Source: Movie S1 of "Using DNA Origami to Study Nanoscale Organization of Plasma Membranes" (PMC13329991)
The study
The authors insert synthetic lipid anchors carrying single-stranded DNA into the plasma membrane of living cultured mouse embryonic fibroblasts. They track single lipid anchors, or fluorescent DNA origami attached to several anchors, to probe how the membrane is organised at the nanoscale.

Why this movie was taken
It belongs to the characterisation of the lipid anchors alone, without origami. The anchor is 2C (two saturated 15-carbon chains). Part of its DNA strand binds transiently to a short imager strand carrying the dye Cy3B (DNA-PAINT), so single anchors can be followed by live single-particle tracking. One grayscale panel shows the Cy3B signal; no second channel or cell outline is marked. The printed clock runs from 0 to 10 s; 501 frames make about 20 ms per frame, though only about half are distinct. Scale bar 10 µm. Identification rests on file order and the movie list; the frames carry no sample label.

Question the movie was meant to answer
Can single lipid anchors be detected and tracked in the membrane of living cells, and how do they move?

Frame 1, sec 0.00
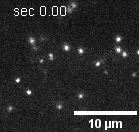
The plasma membrane of a living mouse fibroblast is a fluid lipid bilayer, and here it carries synthetic guests: 2C anchors, whose two saturated 15-carbon chains should sit in the outer leaflet while their DNA strand faces the medium. An anchor becomes visible only while a Cy3B imager strand is paired with that DNA. Free imagers diffuse too fast to form sharp spots, so each spot should report a bound anchor, and most anchors may be dark at any moment. In other cell membranes, lipids diffuse laterally but are slowed by the actin-based skeleton, by proteins anchored to it and by local lipid order. The movie asks whether single anchors can be followed long enough to reveal such motion.

At the start, labelling is sparse: roughly 15 to 20 spots are scattered over a field about 22 µm wide, most of them microns apart, so individual paths should be traceable. Their brightness varies; dimmer, blurred spots could be anchors moving during the exposure, lying out of focus, or binding for only part of it. An elongated spot left of centre is either a moving anchor or two close neighbours. The brightest could hold several dyes. One frame cannot show mobility, and no cell edge is marked, so some spots may be stuck to glass.

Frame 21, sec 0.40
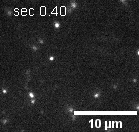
The labelled anchors split into mobile and immobile behaviours. One low on the left jitters by about 0.25 µm every 20 ms yet stays near its start. The anchor that looked elongated at the start moves about 1 µm by 0.18 s, but a second signal lights beside it at 0.14 to 0.16 s, so I can't say which of the two is the one still there at 0.40 s. These irregular steps are what thermal diffusion in a fluid bilayer would produce. A dim signal right of centre brightens at 0.22 s and is gone by 0.32 s; a bright one about 3.5 µm away at 0.36 s is too far to be the same lipid.

By contrast, several bright spots in the upper middle and right hold position within a few hundredths of a micron, then vanish: some by 0.14 s, one between 0.20 and 0.22 s. The spot at the right edge stays put throughout. Such molecules could be anchors trapped in the membrane, or anchors or imagers stuck to glass.

New signals appear away from earlier ones, several of them dim and mobile in the lower middle. Imager binding and release, including anchor re-labelling, probably drives much of this turnover, but bleaching could also end a track.

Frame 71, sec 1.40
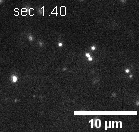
The membrane lets some 2C anchors roam over microns, and one near the right edge switches from roaming to arrest. It lights at 0.46 s, wanders about 2.4 µm, then holds within about 0.03 µm from 1.00 to 1.30 s, just as bright as before, and vanishes by 1.34 s. Local trapping in the membrane or contact with glass could stop it so abruptly; slower diffusion alone would not.

Just left of centre, one anchor travels about 2.8 µm between 0.40 and 0.94 s and goes dark. Another lights about 1.3 µm away at 0.96 s, too far for one 20 ms step, and wanders on, so these are two anchors. Their diffusion, near 1 µm²/s, is of the order of lipids in other cell membranes, where labelled phosphatidylethanolamines average about 0.2 to 0.5 µm²/s (PMC4265843).

Other molecules never move: one above keeps its place from 0.40 to 1.06 s, one on the right from 0.44 to 0.94 s. The earlier one at the right edge is gone by 0.58 s.

The three signals right of centre at 1.40 s light one by one, at about 1.16, 1.34 and 1.40 s, in the place where they then move. Imager binding to nearby anchors explains the group without a membrane domain.

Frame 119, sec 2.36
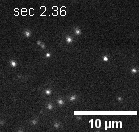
The membrane lets its 2C anchors mix freely: the three signals right of centre do not behave as a lasting cluster. The closest two, about 0.7 µm apart at 1.40 s, drift to about 1.3 µm by 1.54 s, and all three lie roughly 2 µm from one another by 1.72 s. At 1.88 s two signals are close again, but one of them has only just lit up; an original partner is by then over 2 µm away. By 2.04 s none remains there. Independent diffusion, chance meetings and fresh labelling explain this better than shared confinement. The roaming anchor left of centre keeps stepping by about 0.24 µm per 20 ms, near 1.2 µm²/s, and is gone by 1.78 s.

Other molecules stay put: one in the upper middle holds within about 0.1 µm from 1.88 to 2.36 s. It looks hazy, whereas the fast movers look compact, so it may sit at a different depth, perhaps stuck to glass.

Visible signals fall to six or seven by about 1.94 to 2.00 s and recover to about 16 by 2.36 s, including several new ones in the lower middle, consistent with fresh imager binding.

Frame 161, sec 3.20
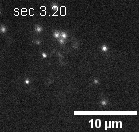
The two populations of labelled molecules now separate in space as well as in behaviour, which probably reveals the cell's edge. Nearly all molecules that stayed fixed so far lie beyond an irregular line across the upper field, and mobile anchors wander up to that line but hardly pass it. A membrane ending there, with anchors or imagers adsorbed on bare glass beyond it, would explain both; a peripheral strip of arrested membrane is less likely but possible. In other DNA-PAINT tracking, unspecific imager binding to glass also had to be suppressed by coating (PMC10356854).

In the upper middle and right, four molecules stay put within about 0.1 µm for 0.4 s or more: two from 2.50 to 2.92 s, one from about 2.6 to 3.06 s, and one from about 2.54 s to the present. Several look blurred or ring-like, so they lie at a different depth from the compact movers. They vanish without prior drift, so imager release or bleaching is likelier than escape.

The mobile lower-middle group is gone by 2.78 s. At 3.20 s three signals lie within about 1.3 µm in the upper middle; two of them move and the third stays fixed until about 3.28 s, so this is chance proximity, not a complex.

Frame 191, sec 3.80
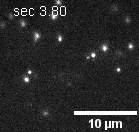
The membrane's mobile anchors return near earlier positions without being clearly confined. In the upper left, a signal linkable from 3.30 to 3.80 s ends only about 0.3 µm from its start. Another, to its right, stays within about 0.7 µm from 3.30 to 3.70 s, yet it steps by about 0.23 µm every 20 ms, like the free roamers. Their diffusion, roughly 0.4 and 0.8 µm²/s, lies within what chance allows for such short paths, so a separate slow class isn't shown; transient confinement by the actin-based skeleton remains possible.

The trio seen at 3.20 s loosens within 0.1 to 0.2 s, again favouring a chance meeting. A similar trio right of centre at 3.70 s has lost at least one visible member by 3.80 s.

The right-hand molecule lit since about 2.54 s still has not moved, so it is firmly trapped or stuck to glass; it lies at the border of the ground the mobile anchors use. Two near the left edge, outside that ground, hold position, then vanish by 3.70 s, consistent with imager release or bleaching. The upper-left mover also looks hazy at times, so haze alone doesn't mean immobility.

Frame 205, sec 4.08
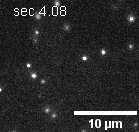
Imagers keep changing which anchors are lit, and this makes groups seem to form and spread. On the left, a third signal lights at 3.94 s between two existing anchors, so the group spans about 1.6 µm. One of the original pair goes dark after 4.00 s, and at 4.04 s a different anchor lights about 1.5 µm away; the loose row at 4.08 s, with gaps near 1.8 µm, is therefore partly a change of members, not a cluster flying apart.

Just right of centre, one bright molecule stays within about 0.7 µm from 3.84 to 4.08 s, too short to prove confinement. Around it, signals appear, fade and vanish within 0.1 to 0.2 s. Linking two of them would need about 2 µm in 0.04 s, far too fast for typical lipid diffusion, so imager exchange between different anchors is likelier.

The right-hand molecule fixed since about 2.54 s goes dark at 3.86 s. A different fixed molecule, about 4 µm away near the right edge, has been lit since 3.78 s and is dimmer at 4.08 s, perhaps from dye blinking or imager release during the exposure. A hazy one in the upper middle holds from 3.86 s.

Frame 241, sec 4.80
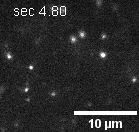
Anchors pass close to one another and to fixed molecules without binding. On the left, only one compact anchor of the earlier pair stays lit after 4.08 s. Another lights about 1 µm from it at 4.20 to 4.22 s and is lost again within about 0.1 s, so this is a newly labelled neighbour, not two anchors moving together; one clear signal remains at 4.44 and 4.56 s.

Right of centre, one bright anchor can be followed in unbroken steps of about 0.23 µm per 20 ms, yet stays within about 1.4 µm. Its diffusion, near 1.2 µm²/s, matches the free roamers, so its returns could be chance or weak confinement.

The fixed molecule near the right edge that was dim at 4.08 s recovers in place. From 4.12 to 4.28 s a mobile anchor passes beside it, briefly merging with it and adding to its light, then moves off toward the field edge. The fixed one stays until about 4.70 s. Recovery argues against permanent dye loss at 4.08 s; blinking or imager exchange fits better. Another compact signal barely moves from 4.20 to 4.44 s, so compactness doesn't guarantee mobility.

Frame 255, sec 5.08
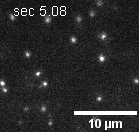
The membrane's most telling behaviour now is a real switch from movement to arrest. The bright anchor on the right has been in continuous view since 4.04 s, stepping about 0.23 µm every 20 ms. At 4.92 to 4.94 s it stops, and to 5.08 s it holds within about 0.03 µm, with unchanged brightness and no dark interval, so replacement by a fixed molecule is unlikely. It stops on ground that mobile anchors use, which favours trapping, by local skeleton or protein contacts or by touching the glass. In other cells, GPI-anchored proteins, also held by lipid chains in the outer leaflet, pause repeatedly in small spots (PMC5691105).

On the left, a compact molecule appears by 4.84 s and stays within about 0.03 µm, while two anchors only 2 to 3 µm away keep shifting. The pair is 0.9 µm apart at 4.90 s and 1.3 µm at 4.98 s, with one gone by 5.02 s. Such neighbouring differences rule out stage drift and again argue against lasting association.

In the upper middle, one of two fixed neighbours vanishes by 5.02 s. A signal appearing 2.5 µm away is probably a different molecule, as linking them would require implausibly fast diffusion.

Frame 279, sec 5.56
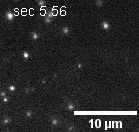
The arrested anchor on the right lets go again, so its stop was reversible. It holds within about 0.03 µm until 5.20 s, resumes steps of up to about 0.3 µm from 5.22 s, moves roughly 0.5 µm with unchanged brightness and goes dark by 5.32 s. An arrest of about 0.28 s between two mobile periods is what temporary trapping in the membrane would produce, though brief contact with the glass isn't excluded. A spot 4 µm away at 5.32 s is too far to be the same lipid.

On the left, two compact anchors wander while a third stays fixed. The upper wanderer, lit from about 5.14 s, ends about 1.7 µm away; the one near the left edge also keeps moving. Both fit free diffusion. The wanderer ends almost where another, motionless molecule vanished by 5.24 s, so a shared position doesn't establish identity.

The fixed compact molecule holds within about 0.03 µm until 5.50 s, over 0.6 s in all, and vanishes without drift; it sits inside ground the mobile anchors use.

Farther up on the right, a molecule fixed until 5.44 s and a new one 1.8 µm away shine together at 5.42 s, so these are two molecules, not a jump.

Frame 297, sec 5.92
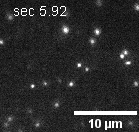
Imagers return to fixed strands in this interval. On the left, the compact fixed site that went dark at 5.52 s relights at full brightness in a single step at 5.68 s, within about 0.03 µm of its old position, and stays there through 5.92 s, though at about half brightness from 5.78 s. Rebinding of an imager to a strand that never moved fits best, with dye blinking as the alternative. The site could be a trapped anchor or DNA on the glass under the cell. A neighbour 2 µm away keeps shifting, and the upper wanderer is gone by 5.74 s.

The anchor just right of centre stays within about 0.6 µm for 0.36 s, with rough diffusion near 0.3 µm²/s. Weak confinement could do this, as could chance over so short a path.

In the upper middle, at the border of the mobile ground, a fixed molecule brightens about 2.5-fold in place between 5.66 and 5.68 s and stays bright. Binding of further imagers at that site would fit, so fixed signals need not be single anchors; recovery from a dim dye state could also explain it.

Near the right edge, one signal appears by 5.80 s and three lie within 1.7 µm by 5.86 s. Imager binding to nearby anchors is likely; this doesn't show a domain.

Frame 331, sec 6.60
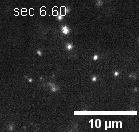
The membrane carries wandering anchors beside fixed sites whose brightness changes in place. The bright upper-middle site stays within about 0.1 µm and shifts between two levels, up by about a third near 5.96 s, back down near 6.08 s, and up again by 6.32 s with a brief low at 6.26 s. Such steps suggest imagers joining and leaving several strands at one spot, in the membrane or on glass; dye blinking is the alternative. On the left, the relit fixed site keeps its place at about half brightness and goes dark near 6.40 s.

Below the bright site, one anchor stays within about 1 µm from 5.92 to 6.48 s. Its rough diffusion, near 0.5 µm²/s, allows either chance returns or weak confinement.

The trio near the right edge is down to one visible signal by 6.04 s. This anchor then roams within about 1.3 µm until 6.48 s. Most of the signals flanking the bright site around 6.00 s are fixed molecules beyond the mobile ground; they go dark one after another, so nothing shows a lasting domain. By 6.60 s, both wanderers' nearest candidates lie over 3 µm away, making label turnover likelier than jumps.

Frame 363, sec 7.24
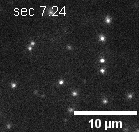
Imagers keep binding and leaving, so the lit subset of anchors changes faster than the membrane itself. Few bright signals remain at 6.82 s, but more than ten are visible by 7.14 s. One fixed site in the upper middle stays bright through the dip, so focus loss or dimmer illumination can't explain it. It holds within about 0.15 µm and dims by 7.14 s. The fluctuating site above it almost disappears at 6.82 s, partly recovers in place by 6.92 s and is gone by 7.24 s, again suggesting imager exchange or blinking.

Free anchors still wander. Near the right edge, one followed from 6.60 to 6.92 s takes 0.4 to 0.8 µm steps; below it, another probably moves 0.4 to 1.1 µm per view from 6.70 s yet ends only about 0.7 µm away, compatible with chance return or weak confinement.

At 7.14 s, five anchors form a loose group on the right; only two clear signals remain there by 7.24 s, so label turnover explains it better than a domain.

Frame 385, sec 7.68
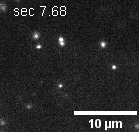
The membrane again stops a moving anchor. The bright one just below centre, lit since 7.14 s, shifts about 0.7 µm by 7.32 s, then stays within about 0.05 µm from 7.38 to 7.68 s. Its path is unbroken and its brightness steady, so it is probably one anchor that becomes trapped, as another did at 4.94 s, and not a newly labelled fixed molecule. Neighbours within a few microns keep moving meanwhile.

On the right, a molecule fixed until 7.40 s is dark from 7.42 s, and another sits motionless 1 µm away from 7.50 s. Both lie beyond or at the border of the mobile ground, so two adsorbed molecules lit in turn are likelier than a hop between traps. Below it, a compact anchor moves 0.5 to 0.7 µm per view and travels 1.5 µm in 0.22 s, consistent with diffusion near 1 µm²/s; so few steps don't show directed transport.

Upper left, one anchor wanders 0.4 to 0.7 µm per view, while the molecule above it shifts less and turns hazy by 7.60 s, from a depth change or replacement. At 7.68 s, a new signal about 0.7 µm from a nearly fixed upper-middle molecule doesn't establish association.

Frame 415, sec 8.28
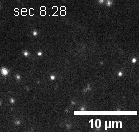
The membrane lets one anchor on the right roam: visible from 7.74 s, it steps about 0.29 µm every 20 ms and ends about 2 µm away. Its unbroken path gives diffusion near 1.2 µm²/s, like the other free roamers, with no sign of directed transport.

The anchor arrested below centre starts to shift at about 7.76 s, moves roughly 0.2 µm and goes dark by 7.86 s, which weakly favours release from temporary trapping.

Near the left edge, outside the mobile ground, a site appears at 7.88 s and stays within about 0.02 µm. It brightens only slightly; its enlarged look at 8.28 s is a rise lasting a single image. One imager on one fixed strand would fit, probably on glass, and a few hundredths of a second of extra light can't show several imagers. A hazy top-right molecule stays equally fixed over much of the same period.

The upper-left hazy molecule wanders within about 1 µm, then looks compact by 8.18 s, so its earlier haze was probably a temporary depth change, unless it was replaced. Below it, the wanderer is dark at 8.08 s, making its identity uncertain afterwards.

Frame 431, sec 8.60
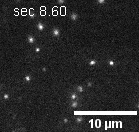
Neighbouring anchors now differ in pace, and relabelling explains some of what looks like jumping. In the upper left, one anchor goes dark after 8.28 s, and another lights about 0.9 µm away at 8.34 s; it makes small steps and seems to pause briefly near 8.50 s. The compact neighbour creeps about 0.7 µm over the interval, with diffusion near 0.3 µm²/s, while a third beside it is slower still, near 0.15 µm²/s until 8.52 s. Local crowding or weak confinement could slow them, though paths this short leave room for chance.

On the right, an anchor lit from about 8.30 s wanders freely at roughly 1.5 µm²/s, so slowing is not general. A second signal lights there at about 8.56 s. The pair in the lower middle separates from 0.9 µm to over 2 µm by 8.54 s, so it isn't bound together.

The bright left-edge site drops to a faint residue between 8.32 and 8.34 s, without having moved. Loss of one imager or bleaching of one dye would do this in a single step.

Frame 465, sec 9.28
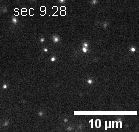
The membrane lets anchors pass close to one another without holding them together. In the upper left, a hazy molecule creeps about 1 µm over the interval, so haze again doesn't mean immobility. A bright compact anchor lies about 0.7 µm from it at 9.06 s and 1.6 µm away by 9.16 s, if linked correctly. The smaller compact anchor beside them steps 0.2 to 0.6 µm until 9.16 s. Both slow molecules give rough diffusion near 0.3 µm²/s, but by 9.28 s four signals surround the hazy one and compact identities become ambiguous.

One site in the lower middle, lit at 8.60 s, isn't visible at 8.72 or 8.82 s, then reappears within about 0.1 µm and stays through 9.28 s. Imager rebinding at a fixed strand, on membrane or glass, would fit; dye blinking is also possible.

The right-hand signals are gone by 8.94 s. A new pair right of centre, about 0.7 µm apart at 9.28 s, doesn't yet establish association.

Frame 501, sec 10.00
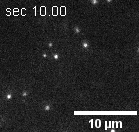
The membrane lets two anchors in the upper left diffuse at different rates side by side, through the end of the recording. The small compact one steps about 0.14 µm every 20 ms, the brighter one about 0.24 µm, giving roughly 0.3 and 1.2 µm²/s. Over some 36 steps each, a difference this large is unlikely to be chance, so local crowding, weak confinement or a bulkier attachment probably slows the first.

The pair right of centre was not a complex. Both signals are dark by 9.44 s. A mobile anchor lights at 9.50 s close to the lower position, perhaps a new one, wanders up to about 1 µm and is gone by 9.76 s. The upper site relights at 9.54 s within about 0.03 µm and stays through 10.00 s, fitting imager rebinding to a fixed strand, or blinking; it lies at the border of the mobile ground, so the strand may be on glass.

The hazy molecule stays almost still from 9.40 s and vanishes by 9.56 s.

Labelled molecules here can be followed for tenths of a second, some for over 1 s. Most fixed ones lay beyond the line that mobile anchors rarely crossed, which points to glass outside the cell, while a few anchors stopped briefly within the mobile ground itself.

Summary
The fibroblast's plasma membrane is a fluid bilayer in which 2C anchors should move laterally by thermal motion. An anchor lights up only while it holds a Cy3B imager, so a changing subset is visible: about 13 clear signals at a time, between 6 and 23, with dips near 1.94 and 6.80 s that recover as fresh imagers bind.

Two populations stand out. Of the tracks lasting about 0.15 s or more, some 157 are mobile and 66 fixed. Mobile anchors together spread linearly with time up to 0.4 s, at about 0.75 µm²/s, as in free diffusion on this scale (single examples at 4.04–4.80 and 7.74–8.28 s). This is somewhat faster than the 0.2 to 0.5 µm²/s reported for labelled phosphatidylethanolamines in other cells (PMC4265843). Fixed molecules hold within a few hundredths of a micron for tenths of a second, or over 1 s (one from 2.54 to 3.84 s). Most fixed ones lie beyond an irregular line across the upper field that mobile anchors rarely cross, probably the edge of the cell with bare glass outside. Inside it, a few anchors stop and start (4.94–5.20 s). Close groups, as at 1.40 and 3.20 s, come apart or change members through relabelling, so no lasting cluster was shown.

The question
Largely answered. Sparse, bright spots stand well above background from 0.00 to 10.00 s, and single paths can be followed without gaps for a median of about 0.3 s, some for over 1 s. Motion is mainly free-looking diffusion, with slower anchors beside faster ones (9.28–10.00 s) and brief arrests (4.94–5.20, 7.38–7.74 s). Moving neighbours rule out stage drift.

The movie alone does not prove that each spot is one anchor in a cell membrane. The edge is inferred from motion, without a membrane marker; there is no anchor-free control, and the sample identity rests on file order. Some fixed signals are probably anchors or imagers adsorbed on glass; others have noted that probes in the bottom membrane are hard to tell from probes bound to the coverslip (PMC4265843), so fixed spots should not be counted as membrane trapping without a check.

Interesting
1. Mobile anchors stop abruptly and can resume. One followed without a gap from 4.04 s halts within about 0.03 µm from 4.94 to 5.20 s, then moves again at unchanged brightness; another halts from about 7.38 to 7.74 s, and one from 1.00 to 1.30 s. Free diffusion at the typical rate would not give this. Trapping by skeleton-linked proteins or brief contact with glass could. Confidence: high for the arrest, low for its cause. Test: covalently dyed anchors, with and without actin disruption, on the top membrane away from glass.

2. Mobile and fixed molecules occupy different ground, and the fixed ones look broader, so they lie at a different depth. Adsorption to glass outside the cell is the simplest reading; a strip of immobile membrane is the alternative. Confidence: moderate to high. Test: image a membrane marker in the same field, and glass without cells or without anchors.

3. Some fixed sites relight at the same spot to within about 0.03 µm (5.68, 8.90 and 9.54 s), and one changes brightness in steps (5.66–7.14 s). Imager rebinding to fixed strands, several strands together, or blinking could do this. Confidence: high for the relighting, low for its cause. Test: vary imager concentration and see whether the dark times change.

4. Two neighbours diffuse about fourfold differently (roughly 0.3 and 1.2 µm²/s, 9.28–10.00 s). Local crowding, lipid order or a bulkier attachment could explain this. Confidence: moderate for the difference, low for its cause. Test: many long tracks mapped onto a membrane marker, comparing saturated and unsaturated anchors.

